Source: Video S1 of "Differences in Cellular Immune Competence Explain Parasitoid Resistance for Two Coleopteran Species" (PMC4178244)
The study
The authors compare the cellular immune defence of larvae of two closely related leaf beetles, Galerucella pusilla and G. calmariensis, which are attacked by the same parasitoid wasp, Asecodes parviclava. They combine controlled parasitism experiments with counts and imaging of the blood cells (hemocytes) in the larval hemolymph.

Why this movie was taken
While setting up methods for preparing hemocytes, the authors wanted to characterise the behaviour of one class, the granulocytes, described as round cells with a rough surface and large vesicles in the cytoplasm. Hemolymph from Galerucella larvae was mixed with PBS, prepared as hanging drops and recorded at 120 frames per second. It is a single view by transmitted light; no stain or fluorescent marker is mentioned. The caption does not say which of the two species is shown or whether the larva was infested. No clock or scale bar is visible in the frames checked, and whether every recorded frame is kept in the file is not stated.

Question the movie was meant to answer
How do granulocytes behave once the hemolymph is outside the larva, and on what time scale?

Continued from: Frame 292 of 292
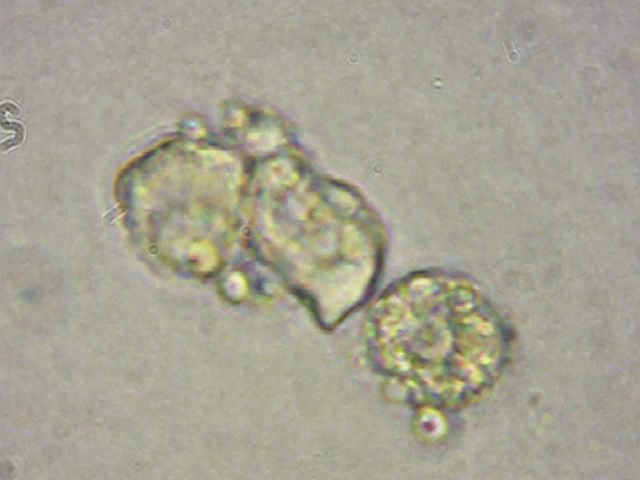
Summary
Granulocytes are larval immune cells; in other insects they phagocytose, help clot hemolymph and start capsules around parasitoid eggs. Here one probable granulocyte, touching two other hemocytes in diluted hemolymph, goes from a lobed, vesicle-filled cell to a round, coarsely granular one in about 2.4 s, if all frames were kept at 120 per second.

For the first 1.6 s its vesicles shift and blur, and two lower lobes recede in turn, through internal flow, squeezing or some turning through focus. From about 1.57 s the outline suddenly swells on every measurable side, by 4 to 12% of the radius within 0.13 s, and the far lobes merge near 1.63 s. A pale sphere forms by 1.65 s, and grains burst from the lower far margin from 1.66 s; a probable second leak follows by about 1.7 s. Large vesicles give way to coarse grains by 1.8 s, and the leaking side deflates by 2.0 s. After a pause, the sphere facing the middle cell disappears and a connected compartment empties between about 2.3 and 2.4 s. Most of the cell persists, and neither neighbour visibly reacts.

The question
The movie answers partly. Outside the larva, this granulocyte remodels for over a second, swells within about a tenth of a second, then loses compartments in separate bursts, each lasting hundredths of a second, all within about 0.8 s. Frames 1 to 189 show the remodelling, 189 to 204 the swelling, 199 to 218 the main discharge and breakup of large vesicles, 218 to 240 the deflation, 240 to 279 the pause, and 280 to 292 the last loss.

The burst time scale is well supported if no frames were dropped, but the delay since bleeding is unknown. One cell in one focal plane cannot show how typical this is, nor whether the cell survives. It also cannot separate regulated degranulation, secretion by rupture and accidental osmotic or mechanical rupture. Secretion by rupture deserves weight: Galerucella granulocytes are reported to share their mode of secretion with Drosophila crystal cells [PMC7211424], which rupture to release a melanizing enzyme [PMC7023112].

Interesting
1. The cell's appearance changes within seconds, from lobed with large vesicles to round and rough. One class could therefore be scored as two, or miscounted after bleeding. I am confident of the change, unsure of its effect on counts. Test: fix hemolymph at set times after bleeding and count with a granulocyte marker.

2. The outline swells all round just before discharge and deflates after it, suggesting that pressure builds and then opens weak points. Confidence is good for the sequence, low for the cause: water entry fits best, but flattening would also widen the outline. Test: vary osmolarity, chelate calcium or block myosin, while imaging in depth with a membrane dye and a dye that enters only leaky cells.

3. The neighbours stay unchanged although grains are released nearby, and the gap beside the middle cell's tip opens when the contact sphere is lost. They may be another class, or not yet triggered, and the sphere may have been a tether. Both ideas are guesses. Test: record longer, with class markers and gentle flow to probe adhesion.

